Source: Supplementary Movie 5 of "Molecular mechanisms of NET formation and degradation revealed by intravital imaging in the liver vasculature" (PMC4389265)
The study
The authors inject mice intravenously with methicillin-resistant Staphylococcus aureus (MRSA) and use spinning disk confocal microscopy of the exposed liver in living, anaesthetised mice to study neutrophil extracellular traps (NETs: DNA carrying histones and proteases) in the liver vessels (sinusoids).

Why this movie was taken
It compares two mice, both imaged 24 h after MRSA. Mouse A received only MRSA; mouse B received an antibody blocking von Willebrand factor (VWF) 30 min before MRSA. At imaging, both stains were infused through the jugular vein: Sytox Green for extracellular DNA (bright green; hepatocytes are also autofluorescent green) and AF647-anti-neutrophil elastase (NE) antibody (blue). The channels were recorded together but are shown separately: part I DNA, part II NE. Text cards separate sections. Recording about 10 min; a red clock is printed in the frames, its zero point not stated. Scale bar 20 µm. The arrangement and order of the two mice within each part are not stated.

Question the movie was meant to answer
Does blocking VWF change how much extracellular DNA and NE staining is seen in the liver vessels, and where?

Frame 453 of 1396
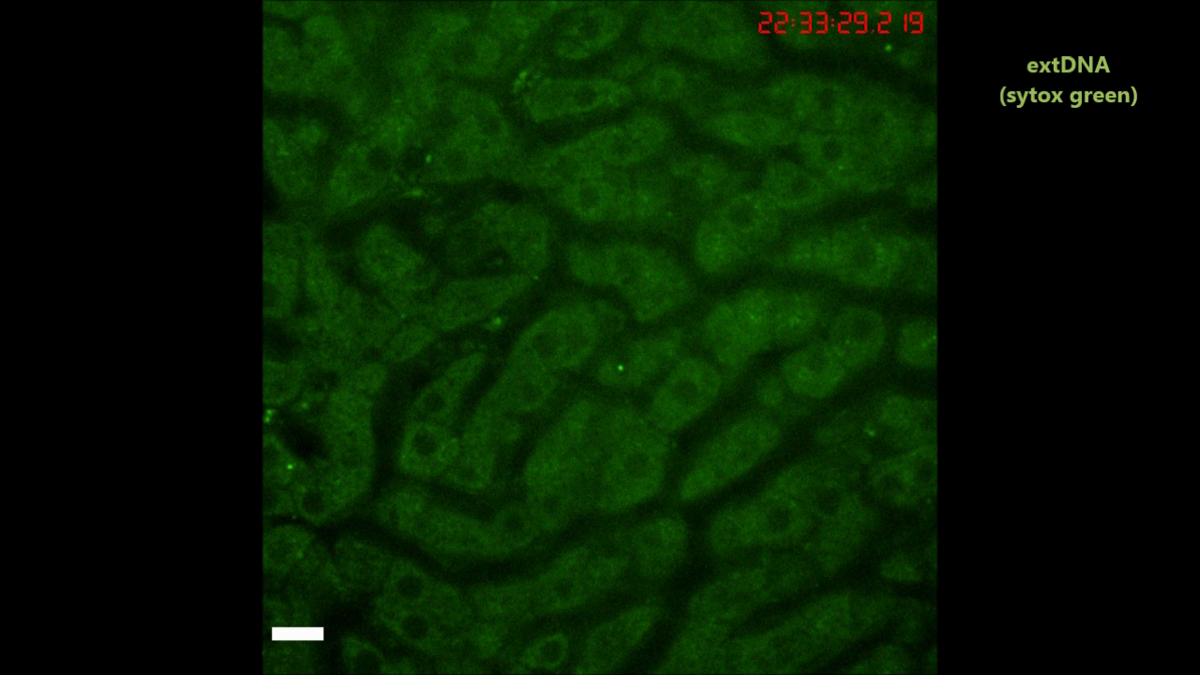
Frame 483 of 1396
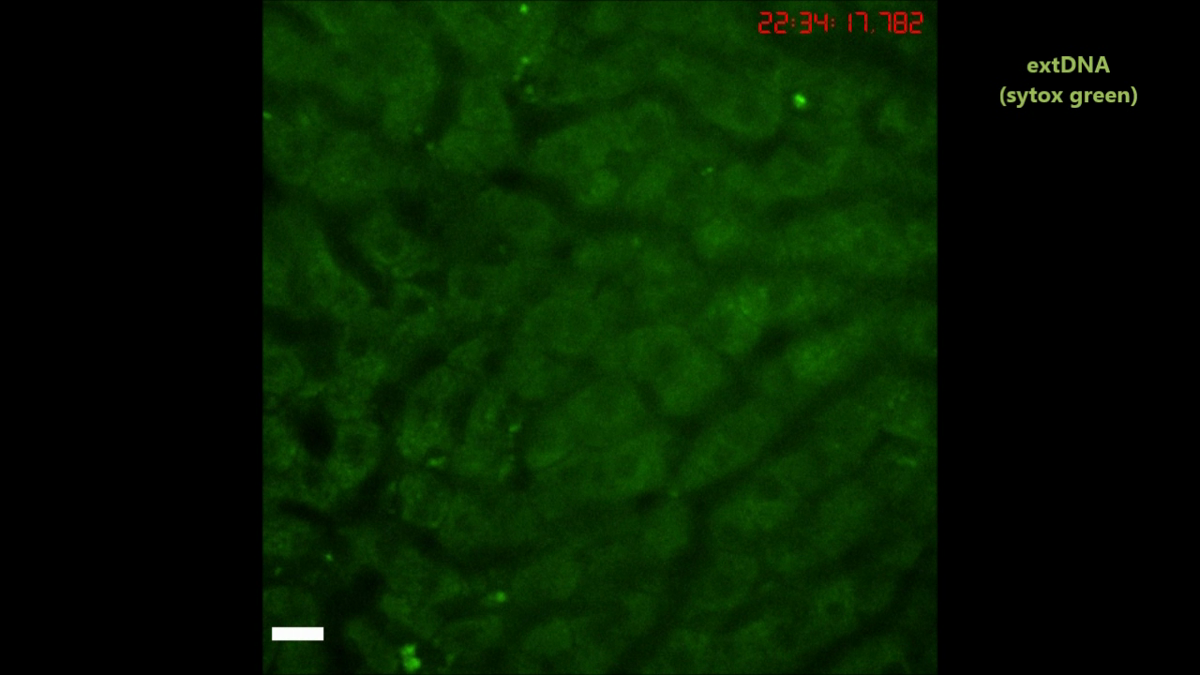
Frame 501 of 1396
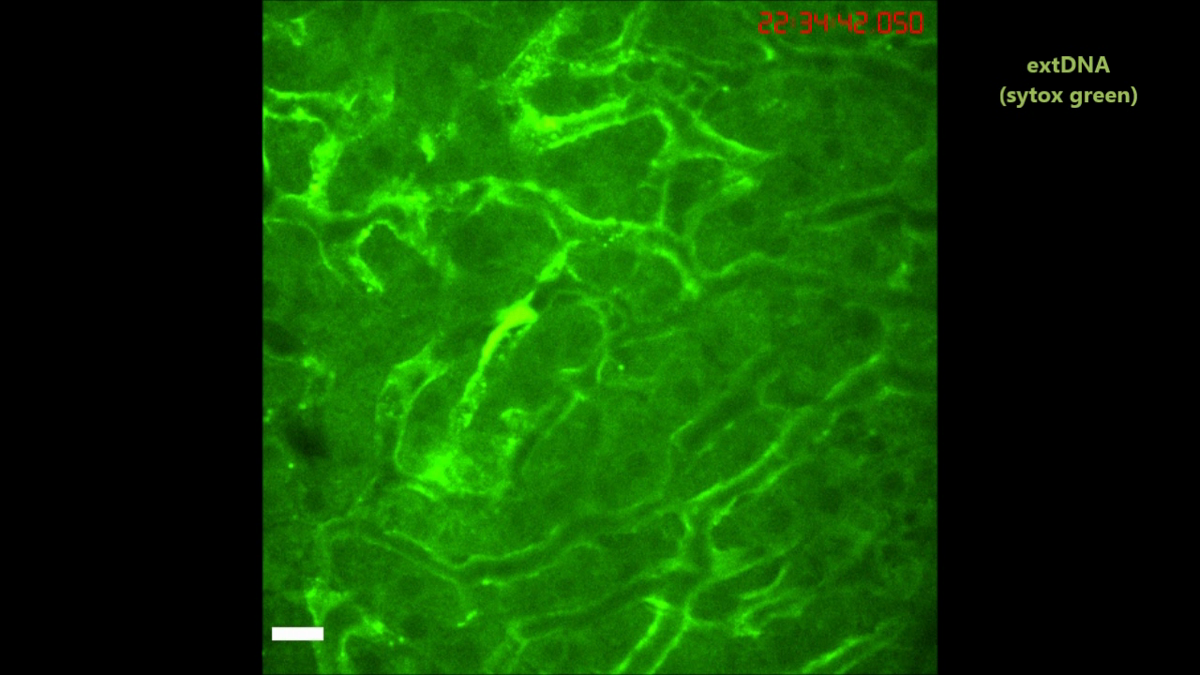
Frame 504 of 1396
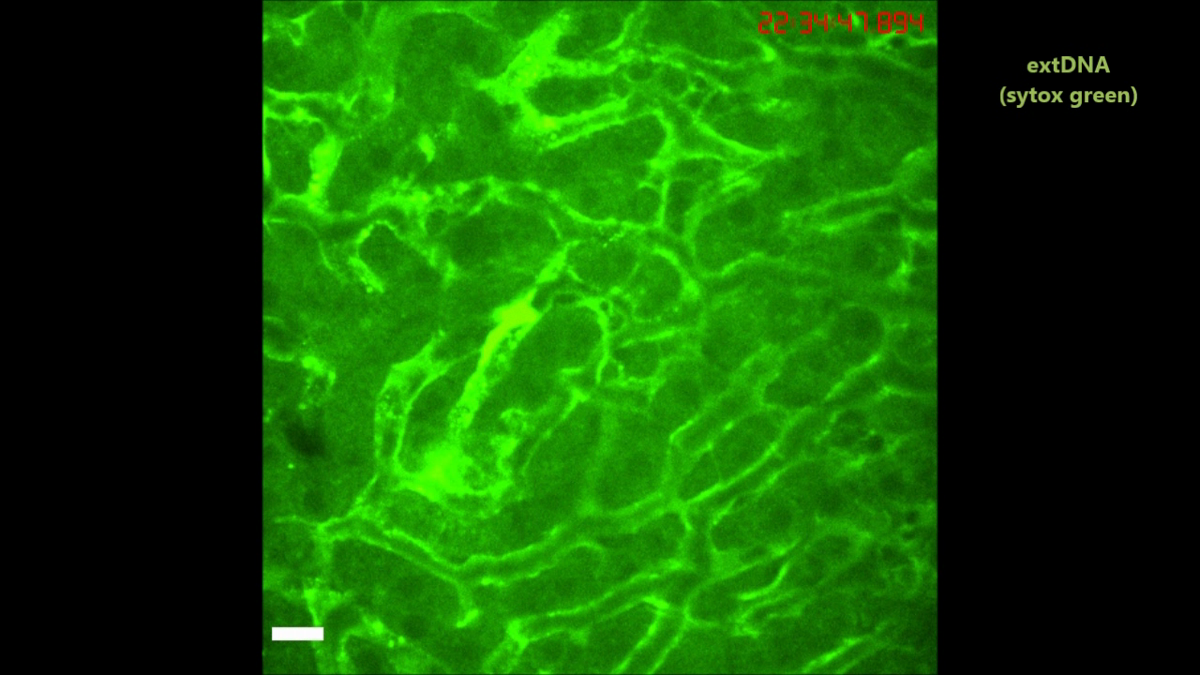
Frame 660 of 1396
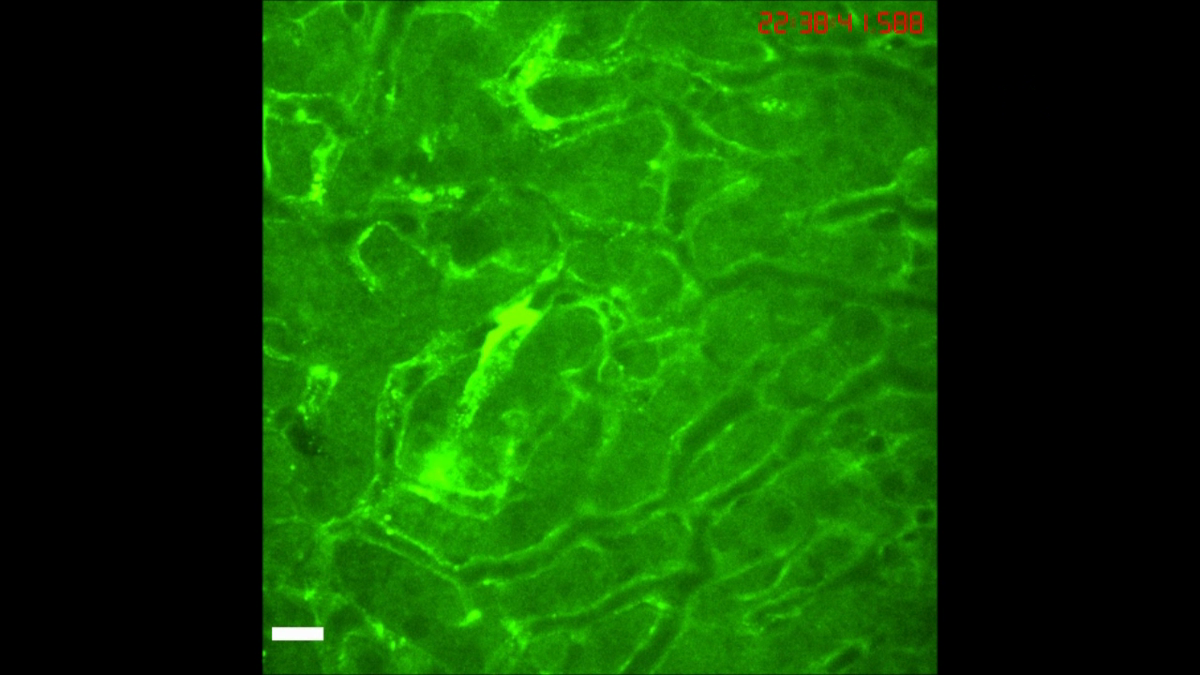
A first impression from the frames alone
The densest DNA is poor in NE, and the brightest NE patches are not the densest DNA. Seen: the thick plug and the mass at its lower end are the brightest Sytox structures (501-660). At the same place, NE shows mainly bead rows and a few patches beside it (1047, 1212). The strongest NE patches sit at nearby branch points where DNA is only moderate. A simple NET should carry both. Inference: the plug may be chromatin from other dying cells, a NET that has lost its NE, or a compact DNA mass that a small dye enters but an IgG does not. The last option would make NE staining underreport the densest NETs and has not been considered in the notes. The channels are shown separately, so registration is by position and printed clock.

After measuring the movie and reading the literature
Two brightest DNA masses hold less elastase
In one infected mouse liver, two very bright DNA masses carry less of a neutrophil enzyme than the moderately bright DNA around them, probably because they include dying-cell DNA or light from another depth; the authors already report DNA-bright dying cells that lack the enzyme.

First, what is missing: this field has no z-stack with both stains, no cell marker and no histone stain, so the cause of the mismatch cannot be tested here.

What is seen. DNA and NE frames with the same printed clock register with zero offset. Across the field NE rises with DNA (r about 0.5) and falls only in about the brightest 1-2% of pixels, for example 125 to 100 at frame 661. Clipping of about 1% of green pixels does not make it. By object, 2 of 5 bright bodies at frame 661, 5 of 9 at 601 and 8 of 13 at 511 are poorer in NE than moderate DNA. Without the plug and the lower mass, the fall vanishes at 511 and shrinks at 601 and 661. The reader's observation is therefore true of two objects, not of dense DNA in general. The densest DNA generally still has more NE than random placement would give, and many strong NE patches lie on bright DNA.

The plug is mostly in lumen, NE-beaded on its flank, and declines mildly from edge (115) to core (93), no lower than its ring. The mass is 65% over hepatocyte, where NE is near background in this plane. But at a second depth that same part is 37% NE-positive against 7% for hepatocytes. This counts against a simple dying hepatocyte and for DNA light from a vessel at another depth. The plug stays NE-poor at that depth.

Explanation (inference): dying-cell DNA about 45%, depth mismatch about 40%, antibody exclusion about 10%, NE loss about 5%. In Movie 4, 1 of 8 Sytox-bright bodies is poor in NE and H2A.X; 7 of 8 are not, which is against both exclusion and necrosis as general rules. Mouse B shows no fall.

The paper already reports Sytox-bright Kupffer cells and hepatocytes that do not overlap NE or histones, and marks necrotic cells in Fig. 3a, also at 24 h. By eye, Fig. 5a uses this field as representative extDNA without marking the masses; the quantification in Figs 3, 5 and 6 uses NE and H2A.X rather than DNA. VWF-block supplements (10f, 11e) contain counts and bacterial load only. Acetaminophen work shows Sytox+ hepatocytes and sinusoidal DNA. What is left as new is a measurement in one field of one mouse: low interest.

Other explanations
Depth mismatch, about 40%: For: the mass has NE at the second plane, and its edge is soft. Against: plug NE-positive is only 11% there and 23% in either plane. Limits: one chance focus shift before Sytox arrived, aligned at r 0.70 with a 16 px shift, so no DNA at that depth. Dense NET excluding IgG, about 10%: For: plug NE falls 115 to 93 inward. Against: core about equals the ring; 7 of 8 bright bodies in Movie 4 keep NE and H2A.X at or above the 73rd percentile, though they are smaller. NET that lost NE, about 5%: no test here. Channel offset or saturation as whole cause: rejected.

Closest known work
PMC4389265 (source, opened) is nearest: Sytox-bright necrotic cells lacking NE and H2A.X. Same kind of mismatch; left as new is only the measurement in this one field. PMC6115735 (opened, passages): acetaminophen liver, Sytox+ hepatocytes and DNA lining sinusoids, DNA persisting after neutrophil depletion (citing earlier work); sterile, no NE comparison in passages read. PMC5770890 (opened, passages): Sytox Orange marks dead-cell DNA in ischaemia-reperfusion liver; no NE overlay in passages read. PMC5056318 (opened, passages): NE-positive chromatin around necrosis in fixed human tissue. PMC9958910 (not opened, abstract only): nuclear DNA signal hampers NET-DNA detection in sections.

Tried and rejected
Offset: zero; plug frac NE+ 0.13-0.23 for shifts to 8 px. Saturation: fall present with about 1% clipped. Bleaching: NE field mean drifts 77 to 69 but the mismatch is there from the first stained frames. 'No NE in plug': false (85th percentile). My earlier reading of the mass as mainly a hepatocyte at about 70% is lowered because its hepatocyte part is 37% NE-positive at a second depth. My earlier reading of a field-wide fall is narrowed to two objects. A check object statistics failed for the plug (seed outside mask), redone in a check.

